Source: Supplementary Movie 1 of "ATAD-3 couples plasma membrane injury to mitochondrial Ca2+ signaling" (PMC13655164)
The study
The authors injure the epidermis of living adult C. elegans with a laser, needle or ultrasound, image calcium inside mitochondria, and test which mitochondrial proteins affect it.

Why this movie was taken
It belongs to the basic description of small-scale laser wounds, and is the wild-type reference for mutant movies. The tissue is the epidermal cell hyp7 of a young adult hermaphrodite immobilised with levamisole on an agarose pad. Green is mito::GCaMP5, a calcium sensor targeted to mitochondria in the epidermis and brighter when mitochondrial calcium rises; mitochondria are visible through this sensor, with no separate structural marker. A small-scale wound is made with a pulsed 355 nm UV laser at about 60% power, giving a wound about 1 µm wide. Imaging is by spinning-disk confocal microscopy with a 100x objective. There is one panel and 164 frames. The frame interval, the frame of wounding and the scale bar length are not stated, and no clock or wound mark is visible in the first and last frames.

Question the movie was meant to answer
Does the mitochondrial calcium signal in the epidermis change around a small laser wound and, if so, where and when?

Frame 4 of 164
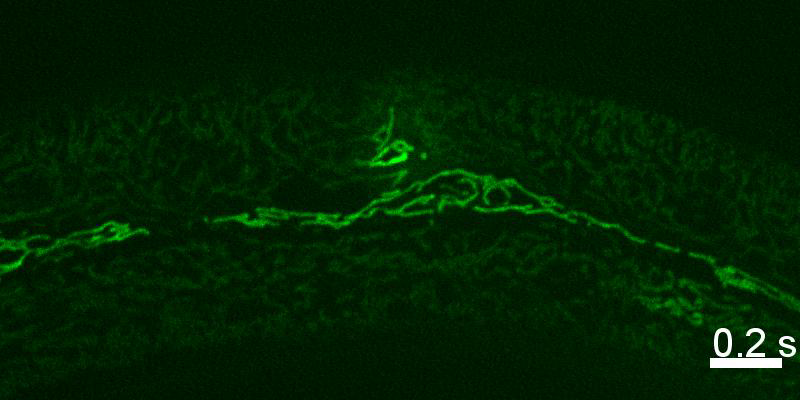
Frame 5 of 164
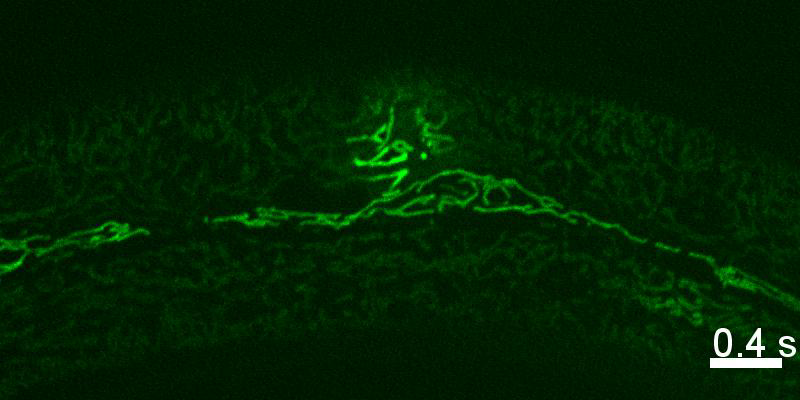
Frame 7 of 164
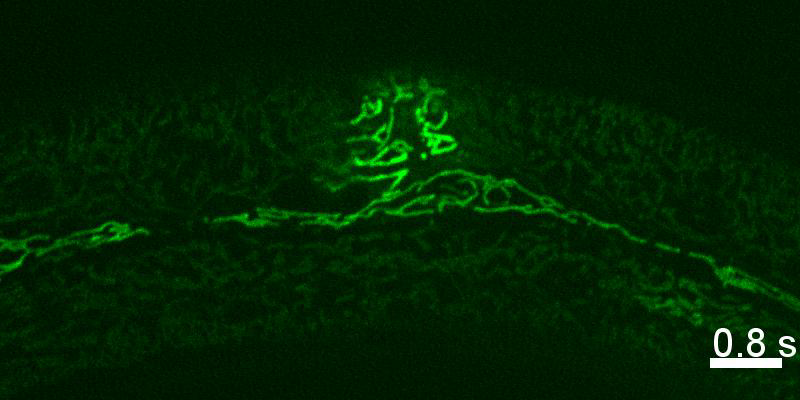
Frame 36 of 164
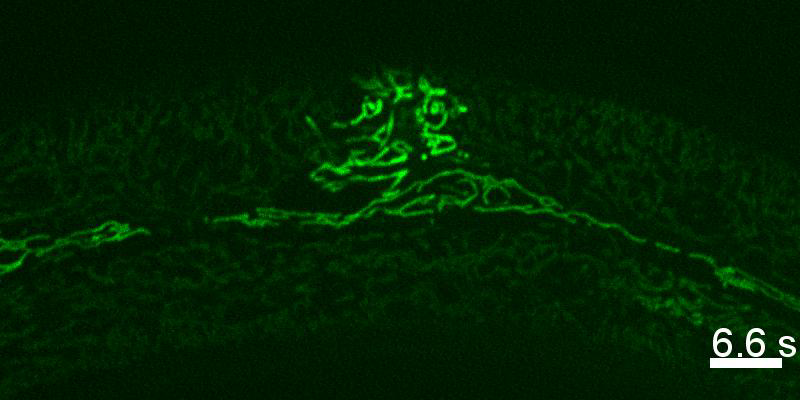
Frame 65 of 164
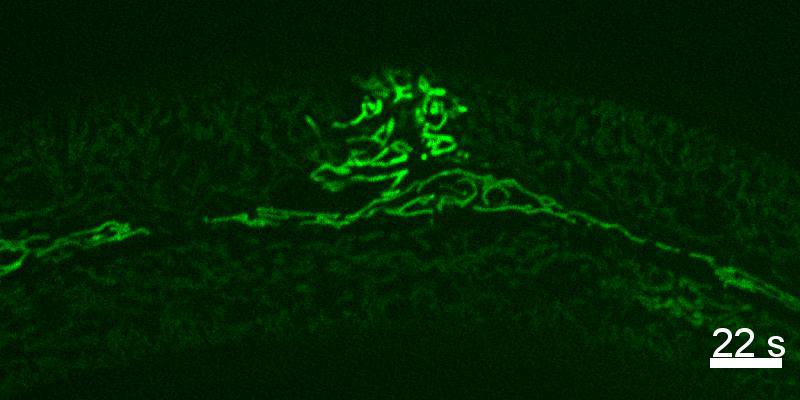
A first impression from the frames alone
Mitochondrial loading spreads, stops within about 2 s, and leaves an abrupt border inside one shared cytoplasm for two minutes. Seen: recruitment moves outward from 0.2 s, ends by about 2 s, and bright organelles then abut dim ones with no shift of the border to 120 s. Inference: diffusion alone should give graded amplitudes and late recruits. A fixed, nearly two-state border suggests a uniporter threshold set during a brief cytosolic gradient, uptake by the first ring of mitochondria that shields the rest, or borders set by separate matrix compartments. The border facing the body edge is unreliable, because threads there blur out of the focal plane.

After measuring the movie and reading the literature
A calcium pulse leaves a lasting mitochondrial border
In one worm, after a tiny laser wound in a skin cell, mitochondria within about 13 micrometres filled with calcium in under two seconds and stayed bright for two minutes, while those just beyond hardly responded, although a faint, short-lived haze, possibly calcium in the surrounding cytoplasm, reached past them.

This account rests on 1 wild-type small wound. The tests its mechanism needs (a separate cytosolic sensor, graded laser power, a z-stack, micu mutants with small wounds) are not in these files.

The first reader saw mitochondrial loading spread, stop within about 2 s, and leave an abrupt border for two minutes. The spread, the stop and the fixed border are real. The radius containing 95% of responding pixels grows from 44 px at 0.2 s to 90 px (about 12.5 um) at 1.8 s and stays there. Drift and saturation are minor. Apparent late recruits are mostly small changes along the bright seam.

"Nearly two-state" is too strong. Of 72 thread segments, 28 change by less than 10 grey levels, 3 by 10-30 and 41 by more, so there is a gap. But responders differ about five-fold and the median falls with distance. Dim threads within 20 px (about 3 um) of the patch gain a faint lasting contrast, perhaps partly blur, and some of it rose after the haze peak; farther out they change by about 1.

The most useful evidence is a faint transient haze between the threads. It peaks at about 1.2-1.8 s, when recruitment ends, and loses about 80% within 10 s, while the patch loses about a quarter. It crosses the border: 20-34 px outside it still reaches half its edge value, where mitochondria gain almost nothing. I infer that it is cytosolic calcium seen by stray sensor; out-of-focus mitochondria are not ruled out.

The account I favour (about 0.65) is a brief calcium pulse, steep MCU-dependent uptake and slow release. It corrects the premise that diffusion must give late recruits: after a brief source, the distance at which calcium exceeds a threshold grows and then stops. The fit does not prove it, since a straight line that stops does better. In 1 of 1 mcu-1 small wound, haze appears with almost no loading and no wider spread, weakly against shielding. In 1 of 1 larger wound the front runs to the field edge. Single organelles loading alone in 2 mutant movies keep separate compartments open.

The paper reports a localized, lasting, MCU-1-dependent response and plots its mean in Supplementary Fig. 1a,b. In what I read it does not measure this border, stop or haze; main figures were not supplied. Gatekept uptake is known, so this is a new case of a known kind. Files MOESM5 and MOESM6 appear swapped relative to their captions.

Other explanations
1) Separate matrix compartments set the border (about 0.12): for it, a thread with unequal tip and base, bright threads beside dim ones, a 5-fold spread of amplitudes, and single-organelle loading in 2 mutant large-wound movies. Against it, nearly all recruitment ends together as the haze peaks, and a larger wound loads the whole field. No matrix marker; not excluded for single organelles.
2) Shielding by the first ring of mitochondria (about 0.10): predicts a wider cytosolic signal without uptake. In 1 of 1 mcu-1 small wound the haze is detectable to about 60-80 px, against about 130 px in the 1 wild type. Weak: baseline falls, contrast and wound dose differ.
3) Optical or display artefact for the whole border (about 0.07): drift and saturation are too small, and dim threads beyond remain resolved with unchanged contrast. The body-edge side is unreliable and the fringe may be blur.
4) Direct laser damage or loss of membrane potential (about 0.06): loading spreads over 1.5 s and is nearly abolished in the mcu-1 small wound (Supplementary Fig. 1a,b). Membrane potential was not imaged here.

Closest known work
Nearest opened: PMC13655164 (source). Same: the movie itself, localized, lasting, MCU-1-dependent uptake, and MICU-1/MICU-3 threshold control. Left as new: the timed stop, the measured steep border with its faint fringe, and the haze that crosses it, in 1 animal.
PMC7855202 (opened in passages): review of cytosolic calcium, then MCU-1 uptake and mitochondrial ROS around the wound in the same epidermis (Xu and Chisholm 2014). Differs: passages give no per-organelle border.
PMC7044169 (opened in passages): wound-proximal mitochondrial fragmentation in the same cell, 50-70 um over 5-10 min, dependent on calcium and MIRO-1. Differs: shape, not calcium loading.
PMC9712903 (opened in passages): review citing Horn 2020, with injury-proximal fragmented mitochondria isolated from distal connected ones. I recall that the original reports polarized mitochondrial calcium; the id I tried was not available, so that is a lead only, and it could lower the novelty.
PMC7434445, PMC7055370 (not opened, abstracts): MICU1-MICU2 gatekeeping.

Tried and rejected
Late recruits: flagged pixels traced mostly to seam threads. Duplicate frames, drift, saturation: excluded as causes. Strict two-state loading: rejected, responders span about 5-fold. Unlimited diffusion front: fits worst; pulse plus threshold does not beat a straight line that stops. Haze as scatter from bright mitochondria: rejected as main source, since it decays within 10 s while they stay bright. The mcu-1 haze profile has a falling baseline and coarse noise, so it is weak evidence only.

